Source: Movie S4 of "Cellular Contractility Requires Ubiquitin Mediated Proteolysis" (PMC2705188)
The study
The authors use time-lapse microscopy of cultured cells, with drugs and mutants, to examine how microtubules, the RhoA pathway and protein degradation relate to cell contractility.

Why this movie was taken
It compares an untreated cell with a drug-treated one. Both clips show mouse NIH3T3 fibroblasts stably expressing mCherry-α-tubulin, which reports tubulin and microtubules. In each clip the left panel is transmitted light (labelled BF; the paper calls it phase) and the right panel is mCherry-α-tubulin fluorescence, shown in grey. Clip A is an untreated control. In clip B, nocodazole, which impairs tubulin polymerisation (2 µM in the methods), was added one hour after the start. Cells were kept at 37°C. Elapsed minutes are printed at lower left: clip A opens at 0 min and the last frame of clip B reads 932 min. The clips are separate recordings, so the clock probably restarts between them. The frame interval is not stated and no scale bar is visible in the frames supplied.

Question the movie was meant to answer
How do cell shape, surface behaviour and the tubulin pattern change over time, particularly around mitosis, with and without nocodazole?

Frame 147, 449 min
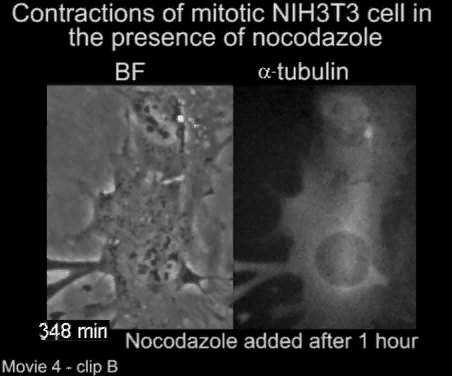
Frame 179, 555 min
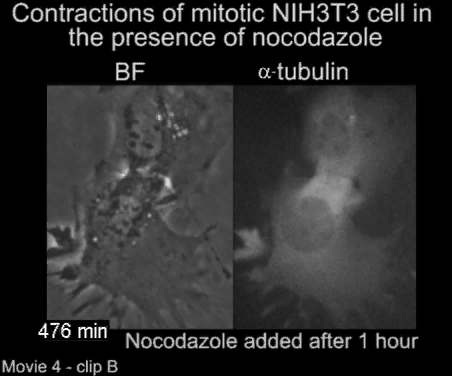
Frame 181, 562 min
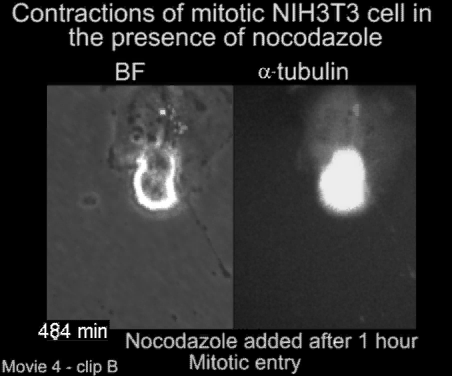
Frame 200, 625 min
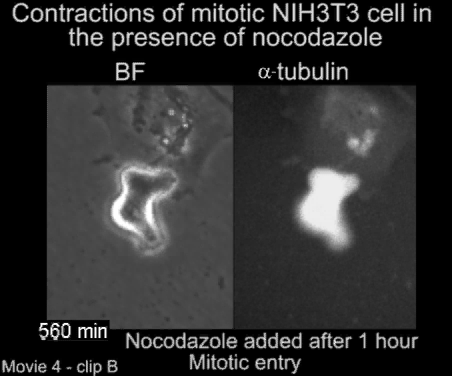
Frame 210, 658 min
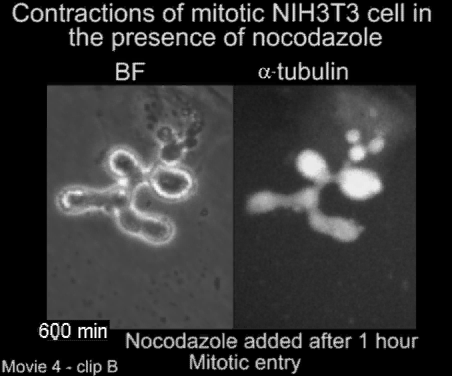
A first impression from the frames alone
The flat cell detaches almost completely within one frame interval while its nucleus still looks intact, so rounding may come before, or occur without, envelope breakdown. At 476 min the cell is broadly spread, with a round tubulin-poor nucleus. At 480 min the lamella has gone and a paler zone still crosses the tubulin signal; at 484 min the cell is compact. The control had already lost its nuclear outline when it was only partly retracted, and it kept retraction fibres. No frame shows condensed chromosomes in this cell, so the 'Mitotic entry' label may rest on shape. Possible readings are ordinary mitotic rounding exaggerated by GEF-H1 and RhoA, late G2 adhesion loss before breakdown, or interphase detachment. The last matters because the study's Movie S3 shows trypsin-detached cells also contracting in nocodazole.

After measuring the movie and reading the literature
Fibroblasts pull in before the nucleus opens
A fibroblast treated with a microtubule drug pulls in most of its spread body within about eight minutes, probably starting before its nucleus opens; an untreated cell in the same film clearly shows this order, which is already known for cells entering division.

When a spread fibroblast enters division it pulls in its edges and rounds up. The first reader saw a nocodazole-treated cell do this suddenly, apparently with its nucleus closed, and asked whether this differs from normal division or is not mitosis at all. The decisive test, a chromatin or envelope marker, does not exist in this material, and the tubulin channel saturates just when the nucleus would open.

The collapse is real, in one cell. Its area falls from 19349 px at 476 min to 8242 at 480 and 4981 at 484: 57% in one 4 min interval, 74% in two. Integrated signal is unchanged across the first step, so gain is not the cause. A paler zone at 480 min (about 0.84 of its clipped surroundings) lies where phase suggests the nucleus, but nearly spans the cell; a closed nucleus is likely, not shown.

The contrast with the control is wrong. The stills jumped from 64 to 84 min. At 80 min the untreated cell has retracted sharply, yet its oval, tubulin-poor nucleus and centrosomes are plain; the outline is lost by about 84 min.

In Movie S6, two of two nocodazole cells are compact with dark nuclei that then fill within one interval: nuclear/cytoplasmic grey 105/167 to 151/149, and 133/232 to 204/220. This cuts both ways. Both cells had pulled in during the first 28 min and stayed partly rounded with closed nuclei for about 9 h, so partial rounding in nocodazole need not mean mitosis.

Interphase detachment is still the weaker reading of clip B. That cell stayed spread for 7 h in drug; the interphase cell of Movie S1 stayed attached for the 52 min filmed after nocodazole; and clip B's later lobes show no tubulin-excluding nucleus, though they are narrow.

The paper says cells detach 'upon reaching prometaphase' and Figure 2 omits the transition. Figure 5 shows compact cells with closed nuclei without comment; Figure S1 does not time rounding. Clip A suggests retraction starts in prophase, slightly before that wording. This is known: Matthews et al. timed HeLa rounding to about 6 min before envelope breakdown, with Ect2 export activating RhoA, and Jones et al. saw adhesion loss already in G2.

So the order is clear in one untreated cell, consistent in two S6 cells and probable in clip B. Cause is untested. Whether microtubule loss speeds the collapse cannot be judged from one treated cell and one cropped control. Ordinary mitotic rounding; low score.

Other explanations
1) Interphase detachment, label wrong (about 8%). FOR: 'Mitotic entry' appears with the shape change; 2 of 2 S6 cells are partly rounded in nocodazole for about 9 h with closed nuclei; the paper shows detached interphase cells contract. AGAINST: clip B stays flat for 7 h in drug; the S1 interphase cell stays attached with a closed nucleus for the 52 min filmed after nocodazole (1 of 1); no tubulin-excluding nucleus in later lobes (not decisive).
2) Collapse made faster by GEF-H1/RhoA (about 20% as an added contribution, not exclusive). FOR: -74% in 8 min against 13.6 +/- 1.8 min for HeLa rounding. AGAINST: the control also changed mostly in one or two intervals and its loss is under-measured by cropping; 1 cell each.
3) Late-G2 adhesion loss before prophase (compatible, cannot tell). Jones et al. 2018 report adhesion loss in G2. The edge retracts locally at 476 min.
4) Pale zone is a thin part of the cell and the envelope was already open (about 15%; overlaps the leading explanation). It would remove clip B as an example, not clip A.
5) Splice or gain artefact (<3%): continuous clock, unchanged integrated signal, neighbour in place.

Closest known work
Nearest: PMC3763371 (Matthews et al. 2012, opened at passages). HeLa imaged every 2 min, 22 cells: rounding begins in early prophase about 6 min before envelope breakdown and before visible condensation; Ect2 leaves the nucleus then and activates RhoA; microtubules not required for that early function. Same: the order and the readout (free tubulin entry). Differs: HeLa, chromatin marker; I saw no test of the order in nocodazole in the passages read. Left as new: only single NIH3T3 examples, and no mechanism. PMC6122981 (Jones et al. 2018, opened at passages): adhesion complexes decline in G2 before rounding, HeLa/U2OS. Abstract only: PMC9106588 (CDK1-cyclin B1/kindlin), PMC10165398 (interphase rounding on detachment), PMC5778756 (microtubule disassembly at prophase). PMC2172639 and PMC276063 (Maddox and Burridge 2003; Cramer and Mitchison 1997) could not be opened.

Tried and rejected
Template search and nucleus/cytoplasm ratio in clip B: wrong centres before 456 min, ratio near 1 in a flat cell, dropped. First control area mask leaked into the background, replaced by an adaptive threshold. Combined two-cell area in S6 changes little across the nuclear opening of the first cell (7008 to 6510 px), so it gives no rounding onset. S8 phase clips: sampled frames and halo do not give the order. S5 and S7: transition too early in the clip or before it starts. S3 was not opened: its cells start detached. S1 opened as the interphase test.

